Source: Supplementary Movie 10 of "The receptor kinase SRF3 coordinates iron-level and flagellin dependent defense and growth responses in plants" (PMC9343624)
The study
The authors work on Arabidopsis thaliana seedling roots and ask how the receptor kinase SRF3 relates to responses to low iron and to flg22, a peptide of bacterial flagellin used to mimic bacteria.

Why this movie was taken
It follows a reporter for the promoter of IRT1, the major root iron transporter, during flg22 treatment. Five-day-old seedlings grown with sufficient iron were moved to a chamber of iron-sufficient medium containing flg22 (1 µM in the related figure). Left: bright field. Middle: pIRT1::NLS-3xYPet, a nuclear-targeted fluorescent protein (green) made where the IRT1 promoter is active. Right: red fluorescence of plants expressing pUBQ10::H2B-mSCARLET, a nuclear histone marker under a ubiquitous promoter, used as a control; this appears to be a different root from the one at left. Widefield microscope, 2x objective. The printed clock runs from 0 to 16 hours; the file has 17 frames, so probably one per hour (images were acquired every 20 min). No scale bar is given.

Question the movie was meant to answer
Does IRT1 promoter activity in the root change during flg22 treatment, and if so, when and where?

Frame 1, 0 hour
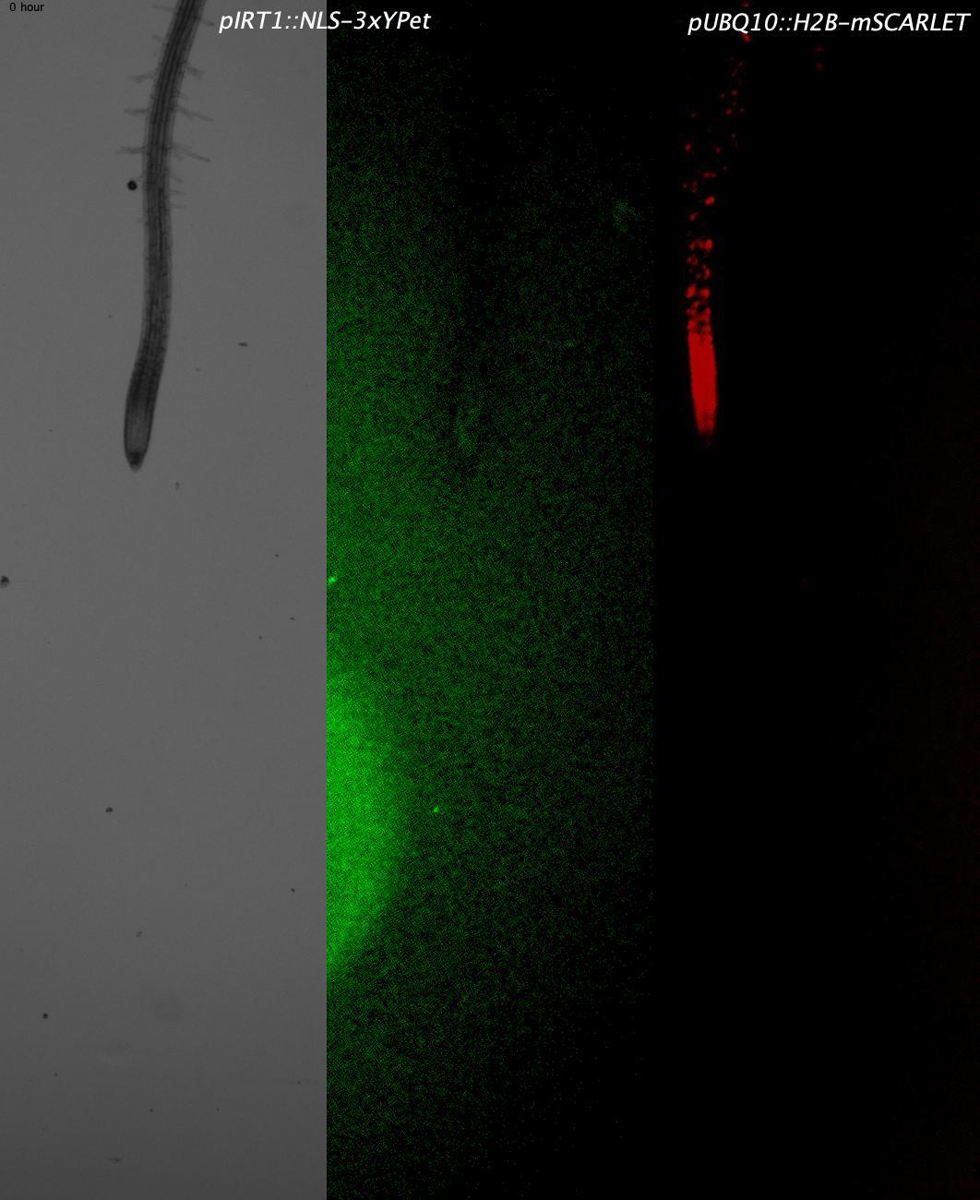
The growing root tip is laid out in developmental order: cap and meristem at the end, then the elongation zone, then the differentiation zone, where epidermal cells have put out root hairs. In the control root, H2B-mSCARLET nuclei merge into a solid block in the meristem, where cells are small and crowded, and separate shootward as cells lengthen.

From other work, IRT1 imports ferrous iron mainly through the epidermis of the differentiation zone. Iron shortage activates its promoter through FIT and partner bHLH factors, whereas sufficient iron keeps expression low. Root cells can sense flg22 through the receptor FLS2 and its co-receptor BAK1. The experiment asks whether this immune signal alone alters IRT1 transcription when iron is plentiful.

At the start, the IRT1 promoter appears to be at or near its low, iron-replete state: no rows of YPet-positive nuclei stand out, even beside the root hairs. Only a faint trace lies near the tip, possibly autofluorescence, and the broad glow lies in the medium beyond the root, so it is not promoter activity, though it could hide weak expression. Because YPet must be made, mature and accumulate in nuclei, any response will appear later than the transcriptional change itself.

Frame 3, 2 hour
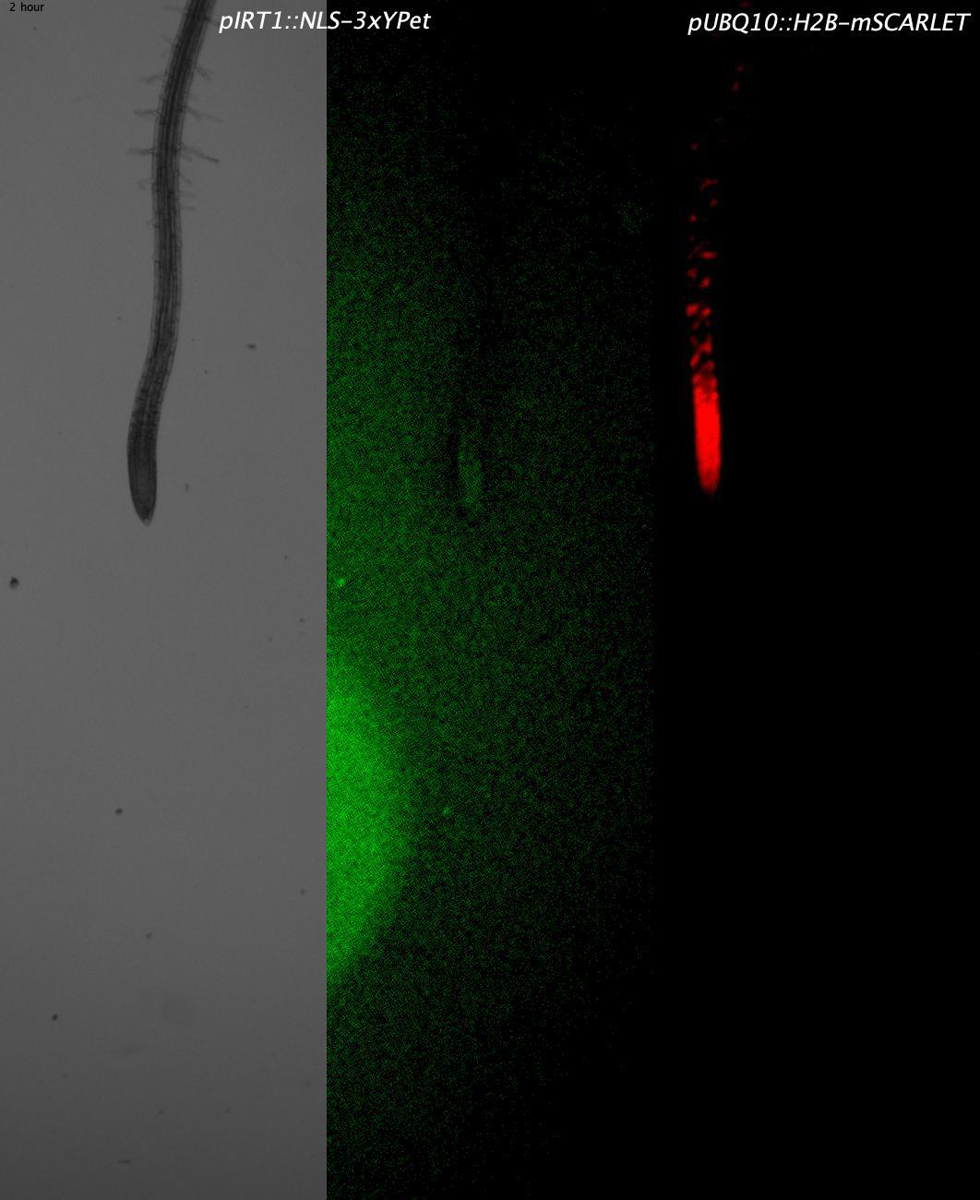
The root keeps growing through the first two hours of flg22, by about one root width per hour, so immune perception has not halted it. It may have slowed it: the study's companion iron-sufficient root without flg22 starts at nearly twice this pace, although that is one root against one. The existing root hairs keep their places along the axis while the tip moves away, as expected when the meristem supplies cells and the elongation zone lengthens them. The control root, which is also in flg22, advances similarly. From other work, flg22 lowers labile ferrous iron in root epidermis within 10 minutes, with recovery by 120 minutes (PMC13666039), so any iron signal would fall in this interval.

The IRT1 promoter still shows no clear response in the differentiation zone: the root beside the hairs is a dark silhouette against the glowing medium, without YPet-positive nuclei. The faint trace near the tip is slightly clearer and moves with it, so it belongs to the root. It could be weak reporter expression in the meristem or autofluorescence; its diffuseness does not decide, since crowded meristem nuclei blur together here. An early transcriptional change could also still be hidden by the time YPet needs to accumulate.

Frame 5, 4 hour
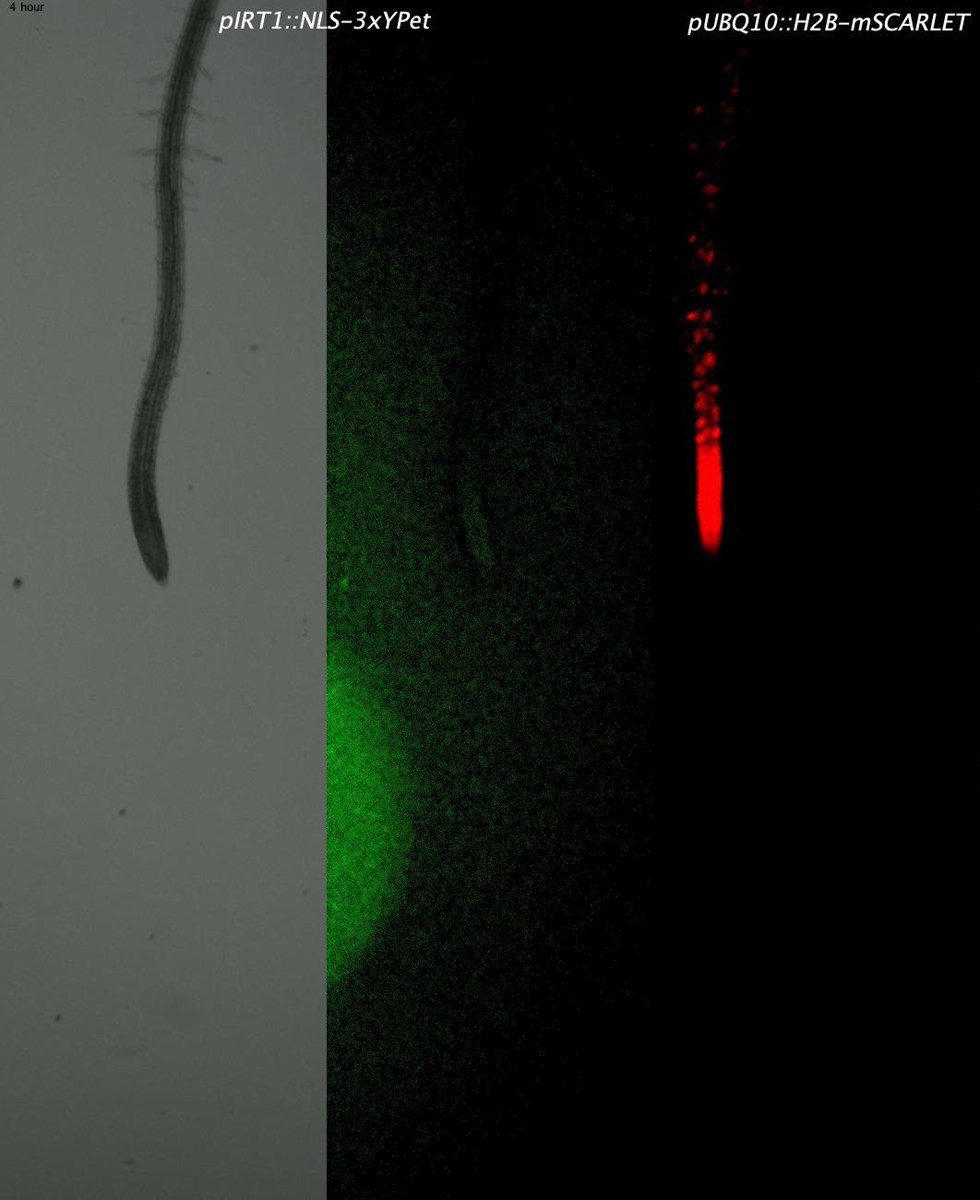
Four hours into flg22, the root is elongating slightly faster than at the start, and the control root advances by a similar distance, so growth shows no progressive slowing. The control's block of crowded H2B-mSCARLET nuclei looks a little longer as it brightens, while separated nuclei trail shootward. That gives no sign of a shrinking meristem and fits cell production that roughly balances the exit of cells into elongation. The reporter root's tip has also swung to a new heading, which requires one flank to elongate faster than the other. This is probably ordinary tropic or waving growth, and nothing here ties it to flg22.

The IRT1 promoter remains without a detectable response: no YPet-positive nuclei appear beside the root hairs or in the elongation zone. The faint tip trace still moves with the root and does not brighten. It dims as the whole channel darkens toward black, so its fading does not separate autofluorescence from weak reporter. Four hours also does not exclude a strong response: in the study's companion low-iron root, positive nuclei emerge only at about 4 to 6 hours. Much of the root lies at the black floor here, so weak expression, or a decrease from it, could not be seen.

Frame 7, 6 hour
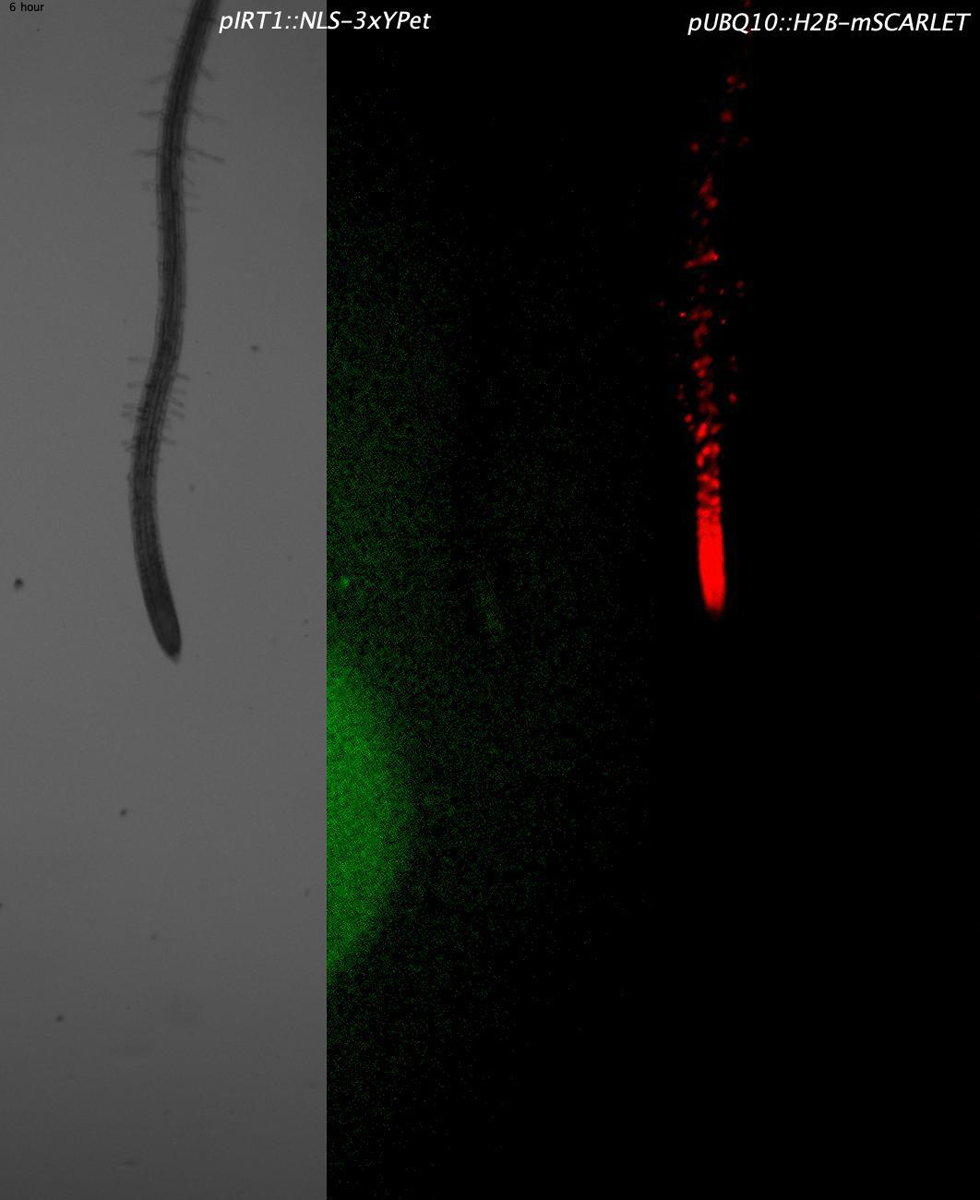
The reporter root has opened a new stretch of differentiation zone. Epidermal cells just shootward of the tip's bend, nearly smooth at 4 hours, now bear a cluster of short root hairs. These cells have probably finished elongating during the flg22 treatment and switched to tip growth, which from other work is focused by ROP GTPases. The older segment between this cluster and the first hairs remains mostly bare. The study's companion roots moved into iron-sufficient or low-iron medium without flg22 leave a bare stretch too, so transfer probably interrupted hair formation. The reporter root elongates at its fastest so far, about 1.4 root widths per hour. In the control, the H2B-mSCARLET block advances with little change in length, and a few nuclei now lie clear of the root's flanks, probably carried into young hairs.

The new hair-bearing epidermis is where IRT1 would be expected, yet no YPet-positive nuclei appear there. Its promoter therefore shows no strong activity even in cells that matured under flg22, but most of the root is at the channel's black floor, so weak activity would be lost. The faint tip trace fades with that darkening and remains unassigned.

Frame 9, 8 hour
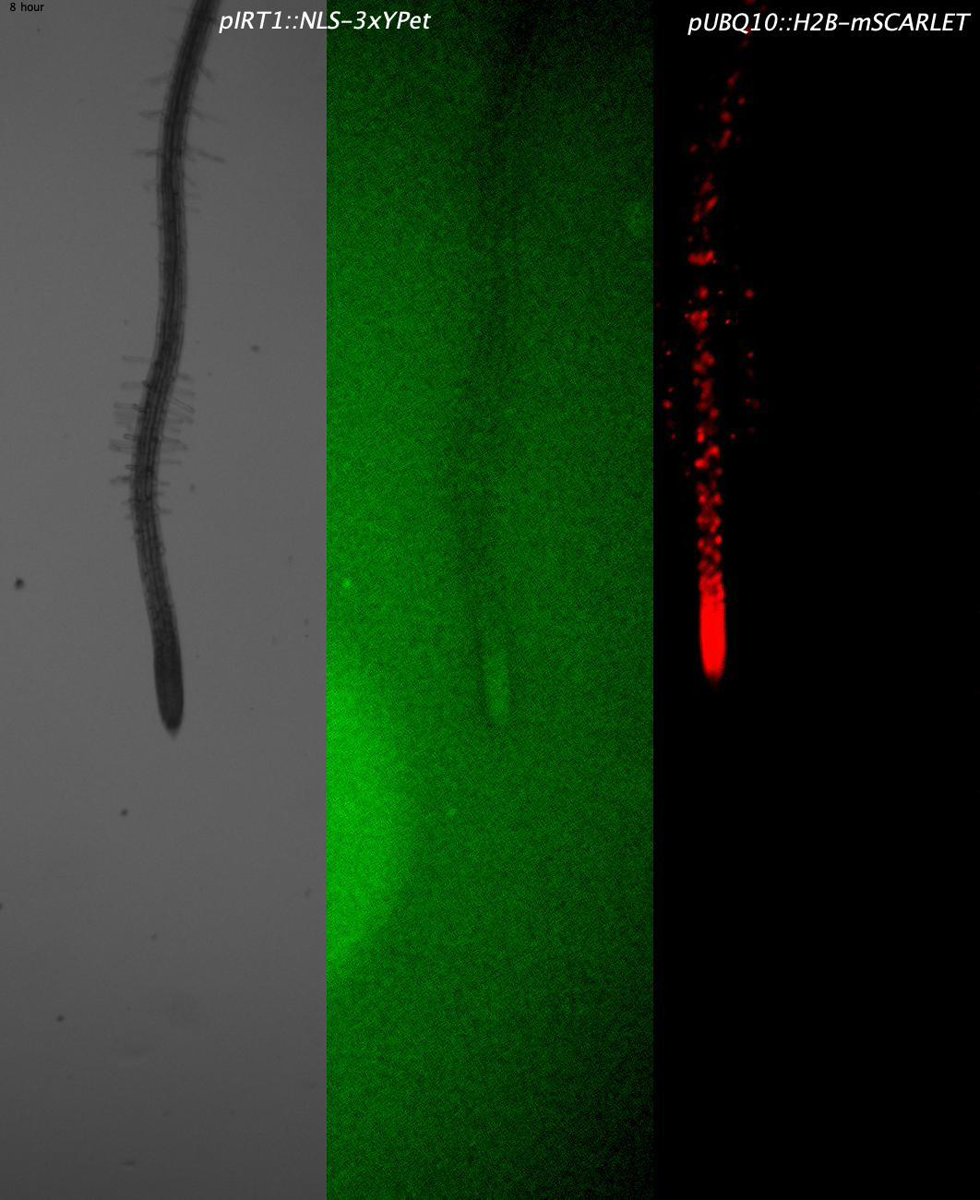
Root hairs in the young differentiation zone are elongating by tip growth, and the newest ones now sit closer to the tip, so maturation continues behind the advancing meristem. In the control, more H2B-mSCARLET nuclei lie well out to either side of the root axis, and the outermost sit farther away than at 6 hours. These nuclei have probably moved into growing hairs, as Arabidopsis hair nuclei are known to do (PMC11178823), though no bright field shows that root's hairs. Both roots elongate at similar rates, and the reporter root's tip has bent back toward its earlier heading.

The IRT1 promoter shows no convincing activation. The YPet channel brightens abruptly throughout the medium in the last hour, so this is a background or acquisition change. It also lifts the root clear of the black floor, making this a better test than the preceding hours, and hair-bearing epidermis still contains no positive nuclei. The meristem stands out more clearly above its surroundings, but weak reporter and autofluorescence remain unresolved.

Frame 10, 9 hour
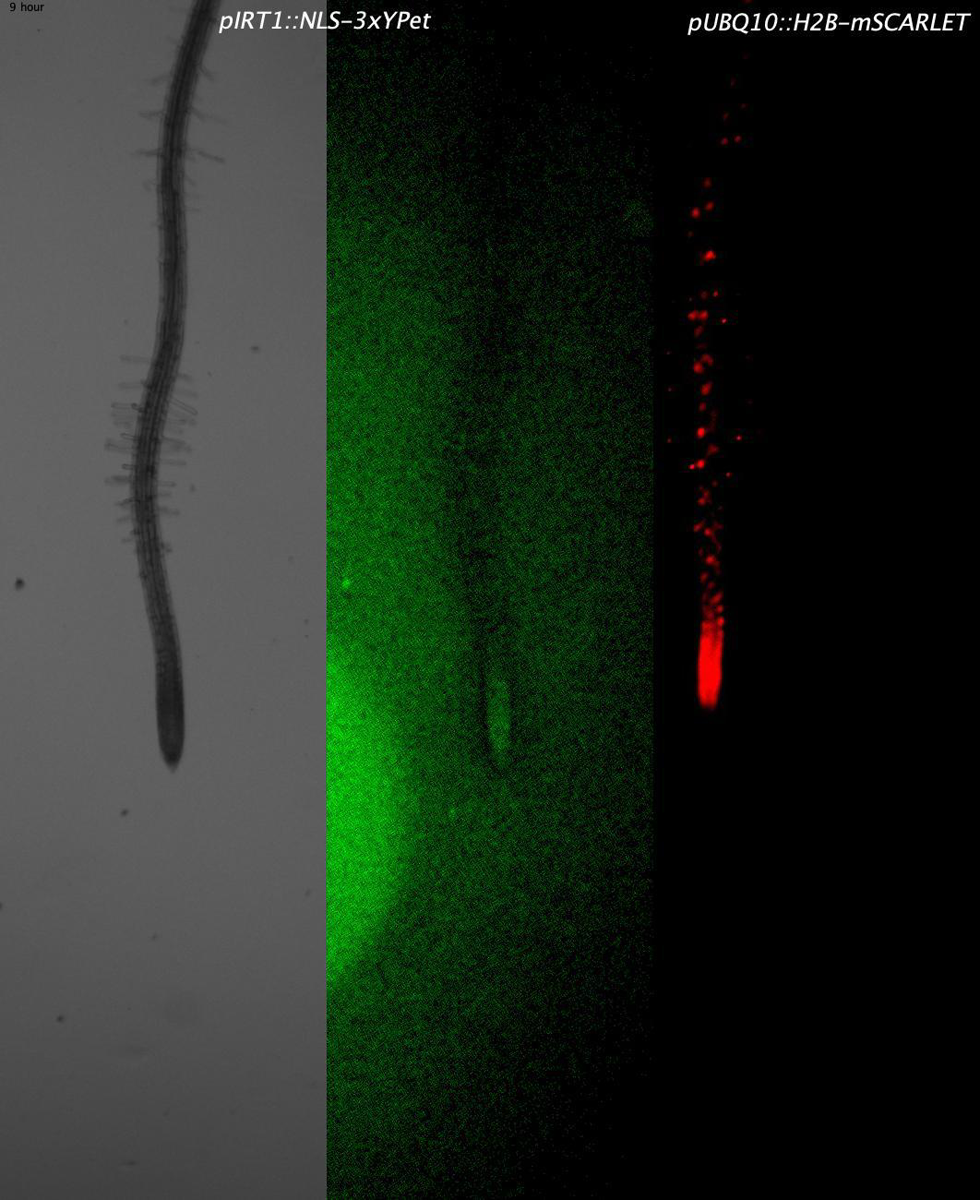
Both roots keep elongating through the ninth hour of flg22, so their meristems and elongation zones still support growth. In the reporter root, the tip continues along its heading and the young root hairs lengthen slightly, showing that tip growth continues in recently matured epidermis.

The IRT1 promoter remains without detectable activation: no YPet-positive nuclei appear among the hairs. The medium glow has largely fallen back, yet the meristem retains its faint signal and moves with the tip. The signal therefore comes from the root, but it still cannot be assigned to YPet rather than autofluorescence.

In the control, many H2B-mSCARLET nuclei in the mature zone dim or drop from view, including those beside the axis. Such broad, rapid fading alongside the YPet background drop more likely reflects exposure or focus than nuclear loss. The greater number of outlying nuclei noted at 8 hours may thus have been partly a brightness effect, rather than new movement into hairs.

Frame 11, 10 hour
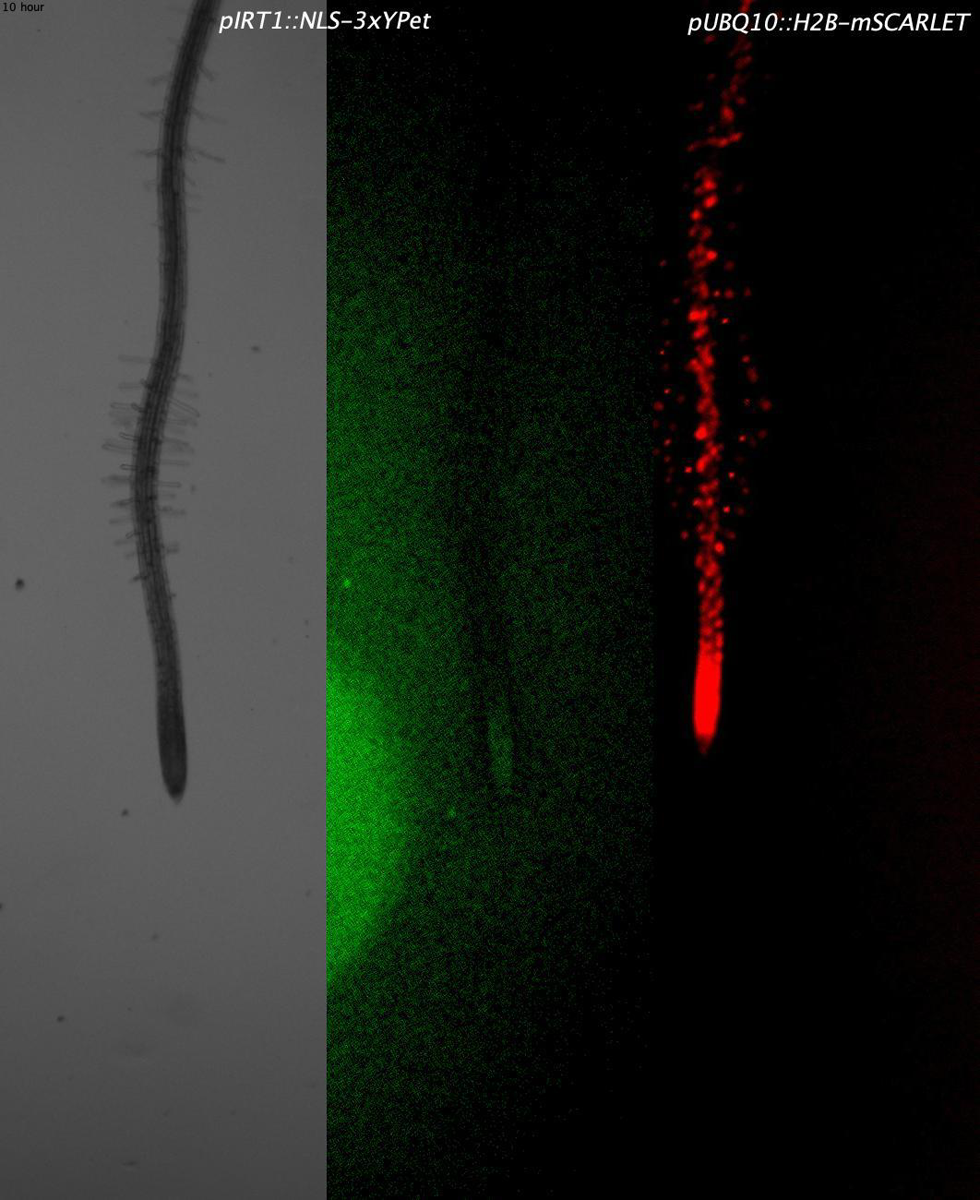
The IRT1 promoter stays without detectable activation ten hours into flg22, even as the reporter root keeps elongating and maturing. Its tip advances at about the earlier pace, and small new hair bulges appear just tipward of the young hairs, so epidermal cells are still entering differentiation. No YPet-positive nuclei appear there. The meristem's faint signal travels with the tip but dims along with the medium glow, so it gives no sign of accumulating reporter.

In the control, H2B-mSCARLET nuclei reappear along the mature root and well to either side of it. A return this fast and widespread, with the cap tip also newly visible, points to restored focus or exposure rather than new histone synthesis. It supports the 9-hour view that nuclei had not been lost. The outlying nuclei are therefore real and probably lie in root hairs, but their reappearance does not time their movement. The control's tip advance is also slightly exaggerated by this brightening.

